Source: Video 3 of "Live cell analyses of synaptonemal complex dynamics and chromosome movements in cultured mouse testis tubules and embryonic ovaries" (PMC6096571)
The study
The authors made transgenic mice expressing the synaptonemal complex protein SYCP3 fused to mCherry, cultured pieces of testis tubule or whole embryonic ovaries in a basement membrane gel, and filmed meiotic prophase nuclei inside the living tissue.

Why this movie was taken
It is one of several short recordings of neighbouring oocytes in an ovary from an embryonic day 16.5 (E16.5) female carrying CSYCP (mCherry on the N-terminus of SYCP3) on a wild-type background. The caption says it shows three zygotene oocytes sharing the same cyst; other nuclei are partly visible at the edges. The single grey channel is mCherry-SYCP3, which labels the chromosome axes; the authors report that telomeres can be recognised by a higher signal than the rest of the axes. Confocal, at 37 °C. A stack was recorded every 5 s for 2 min; how it was projected is not stated. The printed clock reads hours:minutes:seconds. No scale bar.

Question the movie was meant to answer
How do the nuclei, and the chromosome axes inside them, behave over time in oocytes that share a cyst?

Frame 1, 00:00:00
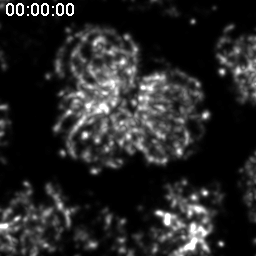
Three oocytes of one germline cyst, sisters from incomplete divisions and normally joined by cytoplasmic bridges, are partway through pairing their chromosomes. mCherry-SYCP3 marks the protein axis along which each chromosome's chromatin loops are anchored. In zygotene, homologous axes are being zipped together by the synaptonemal complex, but SYCP3 lies on both paired and unpaired axes, so it cannot by itself show where synapsis has occurred.

In other work on mouse meiocytes, telomeres attach to the nuclear envelope, where SUN1 and KASH5 couple them to dynein on cytoplasmic microtubules. Pulling on these links moves the chromosomes, helping homologues meet and probably resolving wrong contacts or entanglements. The movie tests whether axes slide within each nucleus, whether whole nuclei turn, and whether cyst-mates move alike.

At this moment the nuclei sit pressed together, filled with thin, crowded axes. Long axes curve along the edges of the upper and lower-left nuclei, as expected if they follow the envelope. In the right nucleus, many axes run toward the side facing its sisters, where bright spots, probably telomeres, gather. This suggests a bouquet-like polarity, although overlapping nuclei in a projection could add to the brightness between the two left-hand ones. Motion cannot yet be judged.

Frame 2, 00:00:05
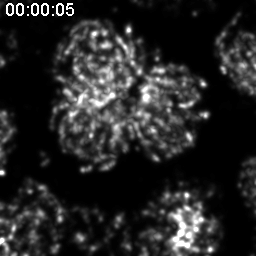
The chromosome axes are moving fast enough that 5 s scrambles much of the pattern, but not equally in the three oocytes. In the right nucleus, hardly any axis can be matched: the row of bright spots facing its sisters has given way to one very bright spot, and a curved axis now lies near the opposite edge. The upper nucleus keeps part of its pattern of nested curved axes, as the nucleus itself shifts slightly away from its sister. Where the upper and lower-left nuclei meet, compact bright spots have been replaced by elongated segments. SYCP3 axes are not expected to be rebuilt in seconds, so these are probably existing axes being repositioned, as dynein pulling on telomeres would do.

Simple tissue drift would shift the pattern without scrambling it, though focus changes could contribute. In the right nucleus, this step cannot separate turning of the whole nucleus from sliding of individual axes. It still has bright signal toward its sisters, but any bouquet there is not a fixed arrangement.

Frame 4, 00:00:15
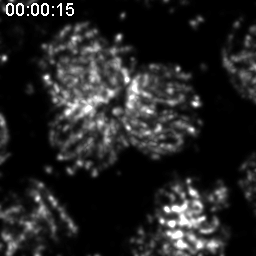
The oocytes keep their overall polarity while their chromosome axes keep moving. In the right nucleus, the single bright spot facing its sisters lengthens and then becomes a row of bright signal along the same side, with many axes running from there toward the opposite edge. In the lower-left nucleus, axes now fan outward from its bright border with the upper nucleus. The earlier doubt about the right nucleus therefore needs refining: individual axes change place, but the clustering persists. If these spots are telomeres, their attachments are probably being pulled toward a preferred part of the envelope, perhaps near the centrosome.

A sustained turn of the right nucleus in the image plane should have carried its bright side around, so this weakens that option; rocking, or rotation about an axis through the cluster, remains possible. The upper nucleus is less ordered: a ring of axes far from its sisters lasts about 5 s, then disappears, by sliding or by turning in depth.

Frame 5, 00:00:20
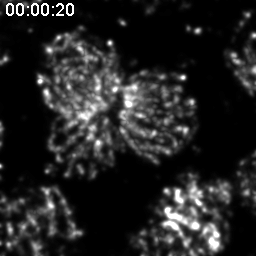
All three oocytes now point their axes toward the middle of the cyst. In the right nucleus, long axes sweep in near-parallel curves along the envelope and converge on the side facing its sisters, where very bright signal persists. The lower-left nucleus still fans out from its border with the upper one, and the bright band there has shortened into a more compact patch. This strengthens the bouquet reading: telomeres are probably held near one pole while the rest of each axis trails across the nucleus. In zebrafish oocytes, the bouquet lies by the centrosome and faces the cytoplasmic bridges [PMC4704784]; a similar layout could explain the shared orientation, but neither structure is labelled here.

The upper nucleus has rearranged most. Its axes now form curved, partly concentric arcs, and bright spots, probably telomeres, tip axes at its outer edge, so not all ends are clustered. The arcs could reflect turning or sliding along the envelope. The three nuclei have also swung together away from the right nucleus's far side, by nearly a fifth of a nuclear width since 5 s. The thick-axed neighbour on the lower right has not gone with them, so the cluster itself, or the tissue around it, is moving rather than the whole field.

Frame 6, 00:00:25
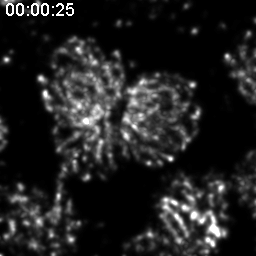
The oocytes keep shuffling their axes, and the bouquet-like layout in the right nucleus has loosened. Its sweeping parallel curves have largely given way to a loop of axes around a darker area, and the bright patch facing its sisters is weaker and more spread out, although that side as a whole stays brighter than the far side. Axes along its lower edge end in bright tips, probably telomeres on the envelope away from the sisters, so any clustering is partial. Telomeres being pulled in different directions could do this, as could a turn in depth.

The lower-left nucleus keeps its fan, focused on one bright spot near the upper nucleus. In the upper nucleus, two bright signals at the outer edge lag behind as the nucleus shifts, so they may have slid along the envelope or been carried by a small turn.

A thin beaded strand now spans the gap from the lower-left nucleus to a neighbour below. That neighbour already held long axes pointing toward the trio at 20 s, so the strand may be one of them drawn out in a nuclear protrusion, or overlap in a projection. Another neighbour's thick axes also reorganise, so the motion is not unique to this trio.

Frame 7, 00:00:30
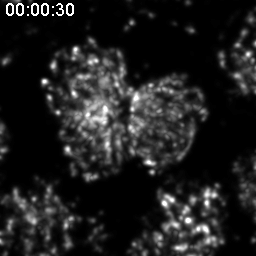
The oocytes keep their axes in motion, and the right nucleus shows best how the envelope shapes this. One long, smooth axis now hugs its outer edge where shorter, angled segments lay 5 s ago, probably because an axis slid or swung flat against the envelope. Farther up, a loop of axis bulges beyond the otherwise round outline, and a short bright rod and spot sit at or just outside the lower edge. Local pulling on telomeres could deform the envelope this way. Bright signal still lines the side facing the sisters, so the partial clustering survives.

The lower-left nucleus keeps near-parallel axes, but its focus has broadened. The upper nucleus retains its string of outer-edge spots, which moves only slightly, arguing against a large turn in this step.

The strand toward the neighbour below is gone, so it was transient, whether protrusion or overlap. The trio has reversed its earlier swing and now moves toward its far-right neighbour while that neighbour moves toward the trio, so uniform stage drift cannot explain the displacement.

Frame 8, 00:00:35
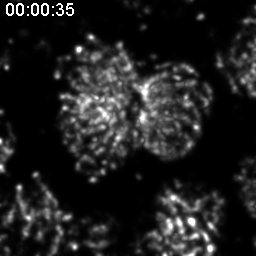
The right oocyte gathers its axes again: two compact bright patches now sit on the side facing its sisters, and near-parallel curved axes sweep from the upper one along the envelope. The loosening noted at 25 s was therefore temporary, as expected if telomeres are held near a preferred region but keep being pulled about within it. The long axis along the outer edge has broken into shorter segments, probably by sliding or tilting out of alignment rather than by disassembly. The rod and spot at the lower edge are gone, leaving a smooth contour, while the bulge farther up persists.

The lower-left nucleus has exchanged its long parallel axes for short, oblique segments, and the upper nucleus's outer-edge string has been rearranged, so its earlier stability was brief.

In the lower-left neighbour, two axes extend outward, each ending in a bright spot, consistent with telomere-led pulling. The trio's shift is not matched by the neighbours below, suggesting local movement rather than stage drift.

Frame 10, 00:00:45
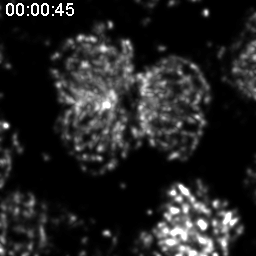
The upper and lower-left oocytes now show back-to-back bouquet-like arrangements. Bright signal first loops around their shared border, then by 45 s condenses into a very bright focus, with axes fanning away from it into both nuclei. The upper nucleus, earlier the least ordered, has joined this polarity, although spots at its outer edge show again that not all ends cluster. Telomeres in each nucleus are probably being pulled toward facing parts of their envelopes; overlap in the projection could exaggerate the focus.

The right nucleus spreads its two bright patches into a row along the sister-facing side. A long axis again follows its outer envelope, and the bulge has rounded out, so that deformation was reversible.

The trio as a whole has come back to about where it was at 5 s, after travelling around a loop roughly a quarter of a nuclear width across in about 40 s. In the lower-left neighbour, the outward axes shorten, then disappear, through retraction or tilting. The thick-axed neighbour brightens too quickly for likely new SYCP3 assembly; changed depth or end-on axes are likelier. One rod and a central spot there stay traceable while shifting together, suggesting some whole-nucleus movement.

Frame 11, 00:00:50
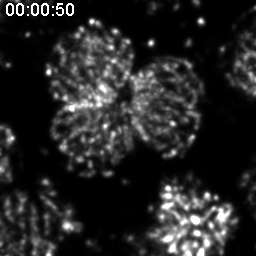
The upper and lower-left oocytes disperse their shared focus while keeping bright signal between them. The single brightest spot gives way to a compact patch just inside the upper nucleus and a row of bright spots along the border, so at least part of the earlier brightness was probably overlap of two separate clusters. The upper nucleus again carries bright spots around its outer edge, probably unclustered telomeres. In the lower-left nucleus, axes now curve along the envelope around a darker pocket, as sliding or a turn in depth could produce.

The right oocyte is calmer than its sisters. Near-parallel axes run from its sister-facing side, where the row of spots has become a denser mesh, but much of its axis pattern can still be matched to that of 40-45 s without any turning. Its axes therefore do not move at a constant pace.

The thick-axed neighbour keeps its large central spot but loses the long rod at its near edge, so its axes move relative to one another. Its sideways shift matches the right oocyte's in this step, although the two moved oppositely in the previous 5 s, so shared drift is at most part of the motion. The lower-left neighbour again shows an outward axis, making such extensions recurrent.

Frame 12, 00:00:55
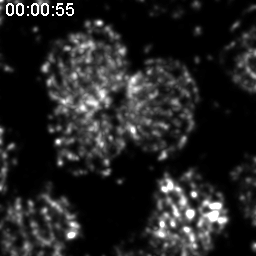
The right oocyte holds some axis ends in place while others move. A short rod on its outer envelope and the spot at its lower edge are both recognisable after 5 s, having travelled little more than the nucleus's own small shift, whereas the sister-facing mesh has given way to a bright streak at one end and a single spot at the other. This uneven motion argues against a large rigid turn and fits telomeres being pulled independently.

The upper and lower-left oocytes keep bright signal between them, but the row of border spots has become a broad patch. The lower-left nucleus has lost its curved axes around the dark pocket, showing mostly short segments, probably through sliding or tilting.

In the thick-axed neighbour, the large central spot persists while the spots and rods around it regroup. Much of the sideways displacement is shared by this nucleus and the trio, so drift probably contributes, but it cannot produce the regrouping.

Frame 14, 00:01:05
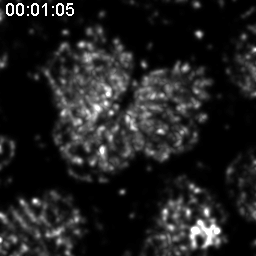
The right oocyte's nucleus changes shape as its axes move. At 60 s, long, near-parallel axes sweep from its sister-facing side while the upper part of its previously smooth far edge starts to break up; by 65 s that edge is ragged, with short axes and bright spots, probably telomeres, jutting outward. The upper nucleus gains a pointed corner with one long, straight axis along its flank. Pulling on telomeres could stretch the envelope this way, although a change in depth could alter both outlines. The rod and lower-edge spot that held at 55 s are gone by 60 s, so that anchoring was brief.

The lower-left nucleus briefly realigns long axes away from the upper nucleus, then shows an axis curving along its lower envelope around a dark pocket. Bright signal between the two persists, so polarity outlasts any particular arrangement.

In the thick-axed neighbour, the large central spot is no longer recognisable, while bright signal concentrates into a branched cluster on one side. Converging axes could produce this, but the dimmer remainder suggests that turning or a depth change contributes.

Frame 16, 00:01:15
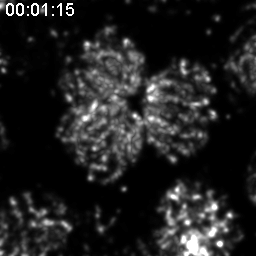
The right oocyte returns to its most polarised layout: by 70 s long axes run obliquely across it from the sister-facing side, and by 75 s two bright patches lie at the near end of that side, with near-parallel axes crossing toward bright tips on the opposite envelope. If those tips are telomeres, some axes have ends far from the cluster, as expected when clustering is partial. The ragged far edge now resolves into these tips.

The upper nucleus first opens loops of axes around dark areas, then rounds up, losing its pointed corner and showing a ring of axes near its outer side. That deformation was therefore reversible, or the corner tilted out of view. Between it and the lower-left nucleus, brightness shrinks to two spots away from the right sister, weakening their shared focus.

A dark gap widens where the three nuclei meet, so they shift or change shape relative to one another. In the thick-axed neighbour, the side cluster seen at 65 s is replaced by, or has shifted into, a dense clump at the edge of the visible part of the nucleus as the surrounding rods spread. Converging axes could produce it, but part of the clump lies out of view.

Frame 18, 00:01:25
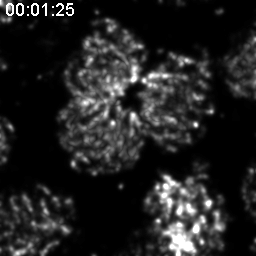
All three oocytes now turn their polarity toward the small unlabelled space where they meet. By 80 s each nucleus has bright spots or short rods, probably telomere clusters, on the envelope bordering this gap, and long axes in the lower-left nucleus sweep away from it. By 85 s a streak in the upper nucleus ends in a bright spot at the gap, almost opposite a long bright axis starting from the right nucleus's corner. The two-nucleus focus described earlier may therefore have been part of a three-way layout. Shared cytoplasm or nearby centrosomes could orient dynein pulling here, but the gap's contents are unlabelled.

The clustering remains partial and mobile: the upper nucleus swaps concentric loops for a bent streak within 5 s, and bright tips persist on the right nucleus's far envelope.

The trio closes a second loop, in the same sense and again about 40 s after the first, so this swaying is recurrent rather than random jitter. The thick-axed neighbour keeps its dense clump while other spots regroup, and between 80 and 85 s it shifts sideways farther than the trio, so stage drift alone cannot explain the movement.

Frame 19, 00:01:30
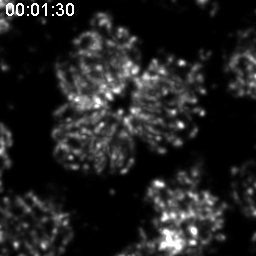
The three oocytes keep their clusters facing the gap while rearranging the axes behind them. In the upper nucleus, the long streak breaks up into a string of bright spots, probably telomeres, along the gap and the border with the lower-left nucleus, while axes on the opposite side curl into a small ring and a knob beyond the main outline. The lower-left nucleus fans its axes away from that border, some ending in bright tips on its far envelope. The right nucleus loses its long corner axis but keeps near-parallel axes running to similar outer tips. Both therefore look polarised, with some probable telomeres still held opposite the cluster.

The thick-axed neighbour keeps its dense clump, but its prominent rods give way to finer spots and a short row, through regrouping or a depth change. The clump moves sideways about as far as the trio, yet the outline of its own nucleus hardly moves, so the clump probably shifts inside the nucleus rather than being carried by drift.

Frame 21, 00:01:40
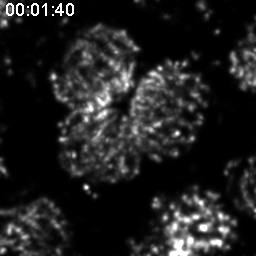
The three oocytes keep polarity toward their sisters but spread the clusters as axes slide or tilt. In the right nucleus, a bright streak near the upper sister at 95 s gives way by 100 s to closely packed axes curving along the sister-facing envelope, with spots, probably telomeres, still lining the far side. One bright spot in its lower part nearly holds its place relative to the nucleus throughout, so some axes stay put while others rearrange.

The lower-left nucleus extends finger-like axes toward its far envelope at 95 s, then shows long axes sweeping from its border with the upper nucleus. The upper nucleus loses its knob only in the second step and rounds up, through relaxation or a depth change.

In the thick-axed neighbour, a probable near-edge pair moves inward while the large central spot stays nearly level, indicating internal rearrangement. The trio reaches the end of another swing at 95 s and turns back by 100 s, so its to-and-fro motion continues beneath the faster shuffling of axes.

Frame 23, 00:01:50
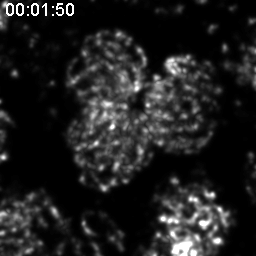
The three oocytes tighten their clusters around the shared gap, then break them up without losing their overall orientation. At 105 s each has bright spots or a bright rim, probably telomeres, on its gap-facing envelope. By 110 s these have mostly given way to finer, scattered signal, yet the gap-facing side of each nucleus as a whole is still clearly brighter than its far side. Individual clusters are therefore brief, while the polarity they belong to lasts longer.

The right nucleus gathers a curved bundle of bright axes in a lobe away from the gap, and by 110 s a notch separates this lobe from the main outline. Telomeres pulled together could push or draw out the envelope there. Its lower bright spot persists to 105 s, then is lost. The upper nucleus curls axes around its rim with one long axis crossing it, while the lower-left nucleus forms a loop at its far envelope.

An oval of axes appears below the trio as the far-right neighbour fades, so the imaged depth has probably shifted and may contribute to these changes. The thick-axed neighbour turns discrete spots into curved axes around dark spaces, but its clump and probably its central spot stay nearly in place while the trio moves sideways, so that displacement is not uniform drift.

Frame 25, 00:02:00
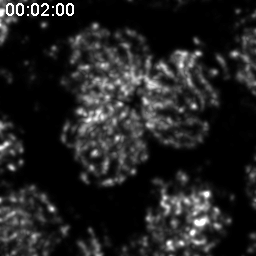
The three oocytes end the movie still rearranging their axes while staying together as a cluster. In the right nucleus, the bright lobe opens out: an oblique streak appears at 115 s, and by 120 s long, wavy axes run from the same region along the outer envelope, probably by sliding or unfolding. Axes in the upper and right nuclei now meet at one corner of the shared gap, so discrete gap-facing clusters partly re-form.

The lower-left nucleus goes from sweeping concentric axes to shorter segments and a loop bulging from its side. One interior spot keeps its position relative to the nucleus over this second step, again favouring independent axis movement over a large turn.

The thick-axed neighbour loses its dense clump, so that clustering was long-lived but reversible. The far-right neighbour reappears as the oval below fades, so depth changes probably contribute.

Over two minutes, the trio shares a recurring orientation, without clear evidence of synchronised axis movements or sustained turning of single nuclei. The cluster as a whole is less still than its axes make it seem: it has swayed through about three loops of roughly 40 s each, and the right nucleus has swung around its sisters by about 20 degrees.

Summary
Zygotene oocytes pair homologous chromosomes while their axes, marked by mCherry-SYCP3, are moved about inside the nucleus. In other work on mouse meiocytes, KASH5 with SUN1 or SUN2 links telomeres to cytoplasmic dynein [PMC10071310], and in fetal mouse oocytes blocking KASH nearly abolishes such movement [PMC13596425]; here that machinery is inferred.

The three cyst-mates stayed together for two minutes while their axes rearranged at an uneven pace: part of each pattern could usually be matched after 5 s, almost none after 15 s, except in the right nucleus from 40 to 55 s. That nucleus kept axes gathered toward its sisters, in near-parallel sweeps (20, 50, 70-75 s) that loosened between times (25 s). The upper and lower-left nuclei condensed bright signal at their shared border at 45 s, then dispersed it by 50 s. By 80-85 s all three had bright spots facing the gap between them; the spots scattered at 110 s, but the gap-facing sides stayed brighter. Bright tips, probably telomeres, also lay on far envelopes, so clustering was partial. Beneath this, the whole trio swayed through about three loops of roughly 40 s, each about a quarter of a nuclear width across.

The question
The movie answers this partly. Axes rearrange continually in all three oocytes, while the nuclei keep their contacts and sway as a group (compare 5, 20, 40, 55 and 80 s). The thick-axed neighbour does not move in step with them, so this is not uniform stage drift. Spots and rods that held position while neighbouring axes changed (50-55, 95-100, 115-120 s) favour independent axis movement over large rigid turns. This fits mouse spermatocytes, where bouquet-stage nuclei largely stop rotating while unclustered telomeres still move fast [PMC4263375]. The cyst-mates share a recurring orientation (20, 85 s), but I saw no clear synchrony in their axis movements. The 5 s interval, the unstated projection and apparent focus shifts (110-120 s) leave brief or modest rotations, axis speeds and telomere paths unresolved, as is the mechanism, since nothing was perturbed.

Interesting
1. The cyst-mates repeatedly orient bright axis ends toward their common gap (clearest at 80-85 s). Throughout, the gap-facing rim of each nucleus was typically about 1.7 times as bright as its far rim, against about 1.2 in a late-zygotene pair filmed in the same study. Centrosomes or cytoplasmic bridges there could set a shared bouquet direction, as proposed in zebrafish [PMC4704784]. Confidence is moderate for the orientation, low for the cause, because overlap adds brightness where nuclei touch. Test: image telomere, centrosome and bridge (TEX14) markers in 3D, comparing cyst-mates with unrelated neighbours.

2. The trio circles as a unit, three times in the same sense (back near the top of its path at 5-10, 45 and 85 s). Two other cysts in the same study also sway, more slowly (about 55-70 s). Tissue movement, forces within the cyst or slow instrument motion could cause it. Confidence is high for the sway, low for the cause. Test: label membranes and somatic cells, and block actomyosin or dynein separately.

3. Nuclear outlines deform locally and recover: a bulge (30-45 s), a pointed corner (65-75 s) and a lobe (105-120 s). Telomere pulling could stretch the envelope. Confidence is low to moderate, because depth changes could mimic this. Test: label the envelope, image volumes faster, and inhibit dynein or remove KASH5.

4. The neighbour at the lower right has thicker, brighter axes and kept a dense clump from about 70 to 110 s, outlasting most clusters in the trio. It may be at a later, more synapsed stage. Confidence is low, since the clump is partly cut off by the edge of the field, and overlap or expression could explain it. Test: SYCP1 staining after filming, with 3D axis tracking.

